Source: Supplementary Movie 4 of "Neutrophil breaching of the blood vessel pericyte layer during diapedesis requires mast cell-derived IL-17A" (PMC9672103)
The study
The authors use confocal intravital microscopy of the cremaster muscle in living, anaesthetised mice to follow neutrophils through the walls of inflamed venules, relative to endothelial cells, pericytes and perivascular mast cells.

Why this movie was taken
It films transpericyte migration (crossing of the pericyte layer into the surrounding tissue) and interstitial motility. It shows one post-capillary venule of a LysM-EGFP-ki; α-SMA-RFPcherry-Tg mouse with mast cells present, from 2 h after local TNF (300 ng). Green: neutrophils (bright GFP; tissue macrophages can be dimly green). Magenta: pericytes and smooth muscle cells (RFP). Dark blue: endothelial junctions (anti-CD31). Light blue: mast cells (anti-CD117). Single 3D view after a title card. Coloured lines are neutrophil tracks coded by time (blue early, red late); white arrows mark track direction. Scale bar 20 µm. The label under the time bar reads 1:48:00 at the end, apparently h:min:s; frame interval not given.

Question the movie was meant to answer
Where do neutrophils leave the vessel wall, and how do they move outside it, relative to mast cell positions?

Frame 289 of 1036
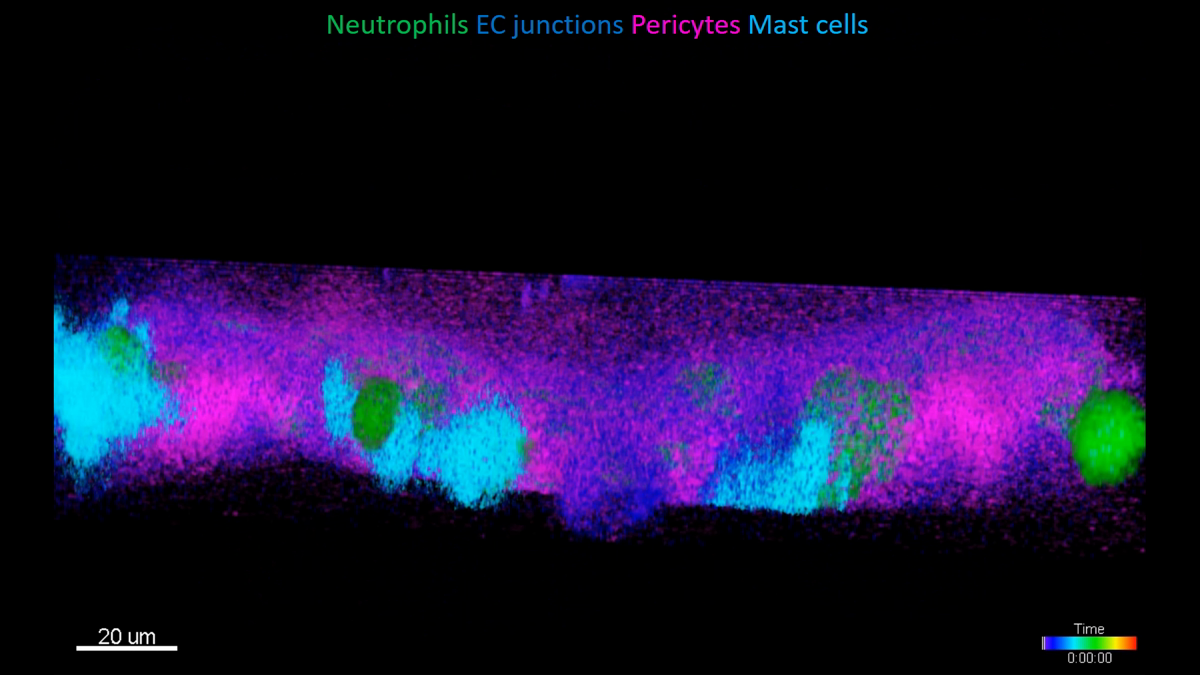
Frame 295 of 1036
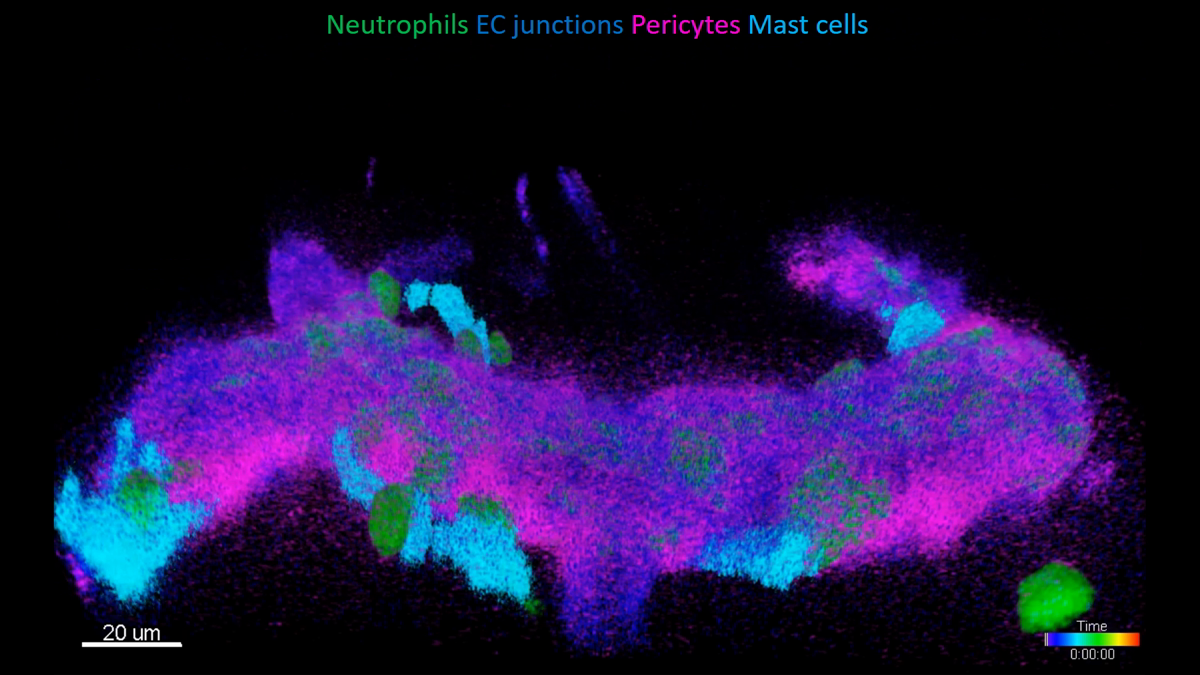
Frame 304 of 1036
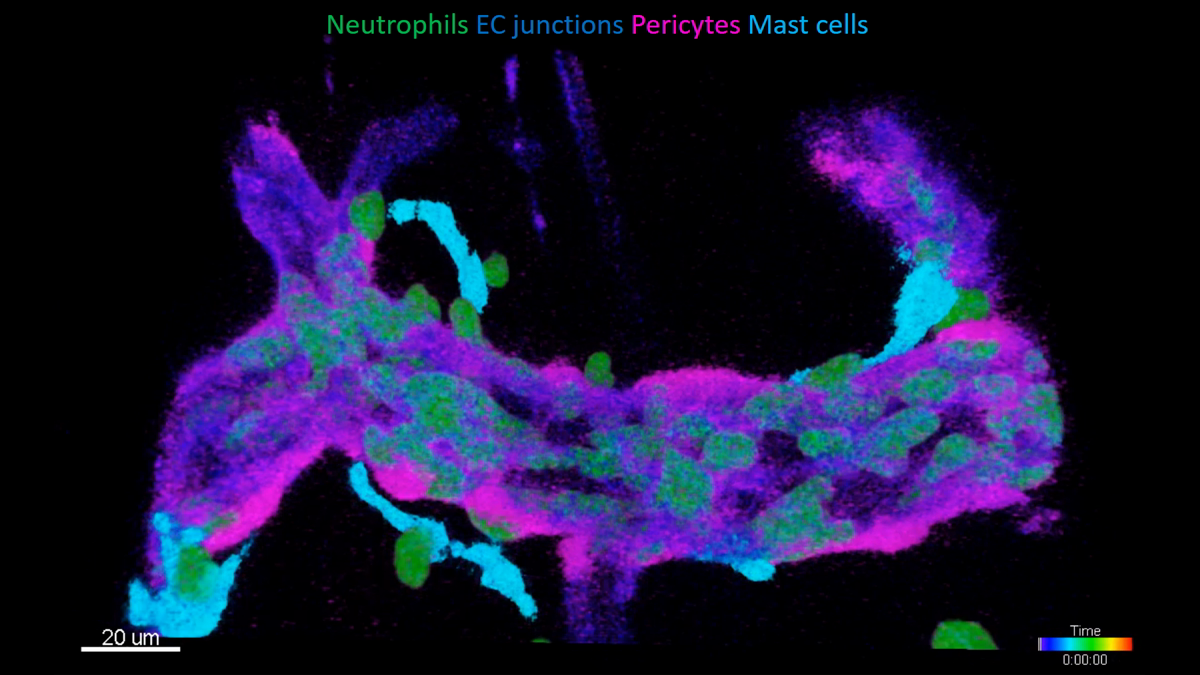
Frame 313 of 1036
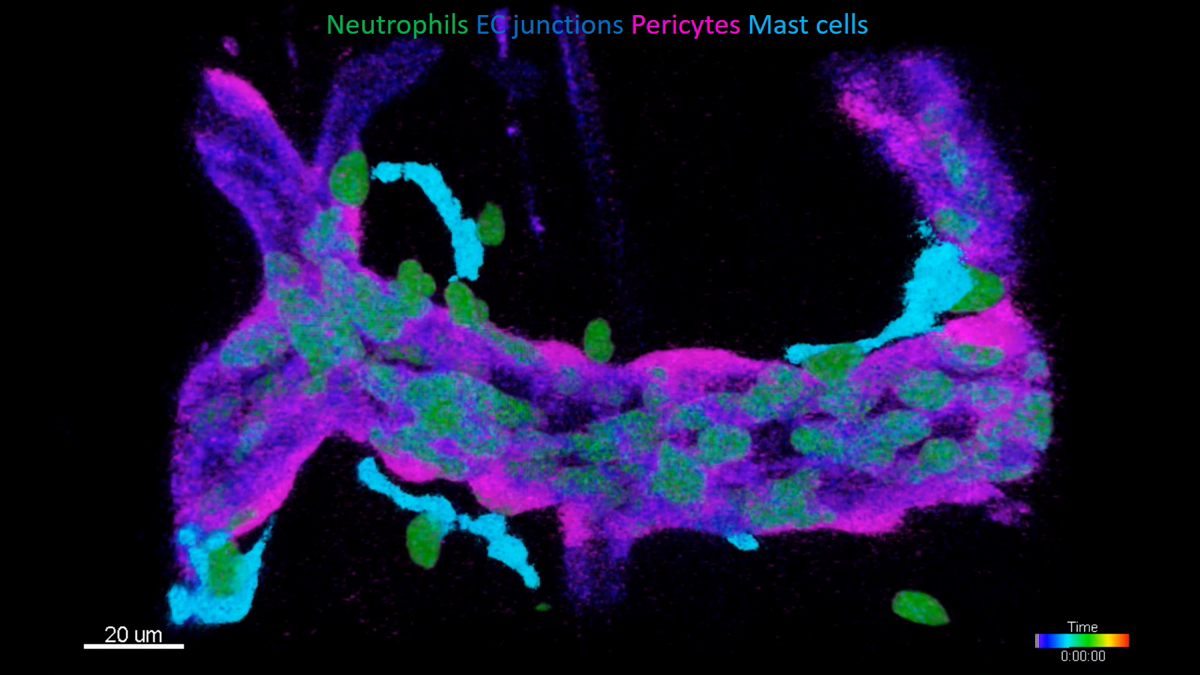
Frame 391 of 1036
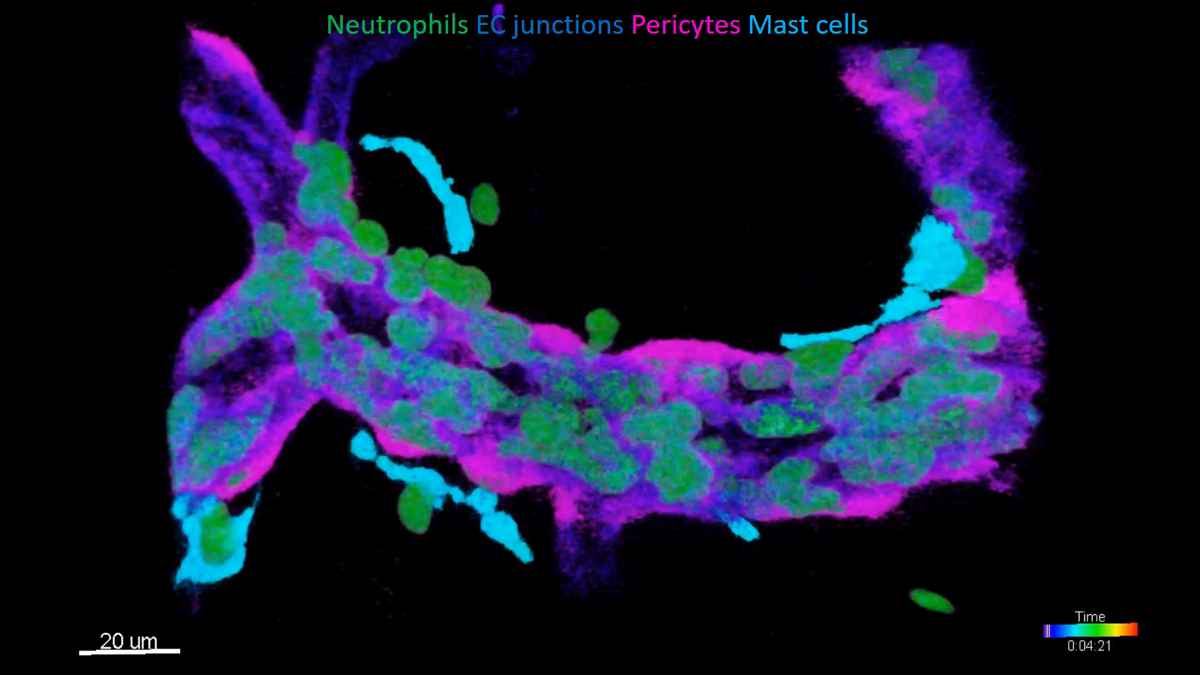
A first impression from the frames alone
A LysM-EGFP cell stays nested within the outline of one mast cell for the whole recording. Once the view turns to the recorded face, a LysM-EGFP cell sits inside the CD117 outline with mast cell signal around much of it. It keeps that place in the sampled frames from the start to about 1:48, while neutrophils elsewhere turn over. From the opposite face the mast cell hid it, so it may lie in a cup, in a deep pocket, or simply in front of the mast cell. Other work reports that activated mast cells can trap live neutrophils. That is one possible reading here. A resident LysM-positive cell, or a neutrophil in the branch wall overlapped in projection, is another. The notes mention this neighbour once and never follow it.

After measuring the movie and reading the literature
Green cell parked in a mast cell notch
In one movie, one green immune cell stays for about 1 h 48 min in what looks like an open notch between a mast cell and the vessel wall; nothing shows that it is trapped inside the mast cell, and another green cell near but outside a mast cell stays about as still.

This concerns one pair of cells in one venule. The tests that would settle it, orthogonal raw slices with Ly6G, a macrophage marker and a viability dye, cannot be run on a rendered movie.

Perivascular mast cells are presented in this study as guides that draw neutrophils out of inflamed venules. The first reader noticed a green cell that never leaves one mast cell. The pair is there. In 106 of 106 distinct images detected (labels 3:37 to 1:48:00), one GFP object sits against the broad mast cell at the branch end, with no visible swap. Corrected for drift from frame 407, its radius of wandering is 1.55 µm and its net shift 2.4 µm, against 46 µm for one departing cell.

Full enclosure is not supported. Edge-on, green is exposed between mast cell prongs; from the opposite face it shows at the mast cell/pericyte border and along the free edge. The share of its outline bordered by CD117 falls from 0.74 to 0.50, its pericyte border rises from 0.04 to 0.13, and visible CD117 area falls from 140 to 77 µm². Retraction and fading label cannot be separated. Movie 5 appears to show the same pair in another rendering, in a cup with a CD117 lip on the wall side. I infer an open crevice between mast cell and pericytes.

Staying still does not implicate the mast cell. A GFP cell outside, though close to, the elongated mast cell is equally confined (radius 1.67 µm, smaller steps), with one linking break. In the mast-cell-deficient movie, interstitial GFP cells seem by eye to keep their places. No clear second pair appeared in the three separate mast-cell-bearing movies sampled (1, 2, 8).

Identity and cause are untested. Methods say dim-GFP macrophages are present and take up both injected antibodies, a warning for both partners. Blended colours cannot decide; a paused neutrophil is slightly favoured.

The text passages, Fig. 1, review file and movie descriptions do not mention such a cell, and it carries no track in frame 819. The Supplementary Information PDF and Figs 2-7 were not opened. Close mast cell-neutrophil contact is known from fixed gastric cancer (PMC5110872); only the long live dwell in this single pair is added. The literature on live trapping was not found.

This is a mildly interesting, probably ordinary contact.

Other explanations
Geometry (exclusive, with the 75% above):
1. Cell wholly inside the mast cell (about 5%). For: CD117 on three sides early, a prong over its upper part at frames 413-483. Against: exposed edge-on and from the opposite side, loosening border, pericyte contact.
2. Cell in the branch wall or lumen, overlapped in projection (about 10%). For: its end abuts the pericytes, and a small GFP profile in the wall lies next to it at frames 391-447. Against: stays beside the mast cell through the rotation, mostly outside the magenta edge.
3. Unrelated depth overlap (about 5%). Against: both faces, edge-on view and movie 5 agree.
4. Different cells taking turns (about 5%). Against: found in 106 of 106 detected images; a swap between images is not fully excluded.
Separate questions:
5. The CD117-positive partner is an antibody-loaded macrophage (about 10%). For: Methods; white mixed-signal patches in movie 5. Against: looks like other mast cells here; authors report that YFP+ mast cells were all labelled, which does not show that every labelled cell is a mast cell.
6. Staying put is unrelated to the mast cell: not excluded, supported by 1 equally still cell outside a mast cell (though near one) and by persistent GFP cells in movie 6.

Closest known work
Nearest opened besides the source: PMC5110872 (opened by passages), electron microscopy of human gastric cancer: large areas of close mast cell-neutrophil contact in tissue. Same: the close contact. Differs: fixed human tumour, no dwell time. Left as new: one live example of a contact lasting about 1 h 48 min beside a TNF-inflamed mouse venule, with the green cell's identity unproven.
PMC9672103 (opened, source): same tissue; scores exits and migration near mast cells, not a cell that stays.
Titles and abstract openings only, not opened: PMC8284598 (mast cell CXCL1 and reverse migration), PMC6456621 (extravasation hotspots), PMC6494422 (neutrophil emperipolesis in megakaryocytes).
The report of activated mast cells trapping live neutrophils, raised by the first reader, did not turn up in five searches; it remains an unchecked lead and may be a nearer precedent.

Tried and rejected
Persistence as evidence of capture: rejected, a GFP cell outside the mast cells is as confined, although it lies near a mast cell and is not a mast-cell-free control. First tracking of that cell used a wrong seed and returned nothing; repeated with automatic linking (one break) and a corrected seed. Raw displacement: rejected because of drift (about 6.9 µm from frame 407). Displayed green to tell neutrophil from macrophage: rejected, colours are blended. Concealment from the opposite face: not upheld. Movie 5 as an independent repeat: rejected. Persistence in movie 6 was judged by eye only, not tracked.

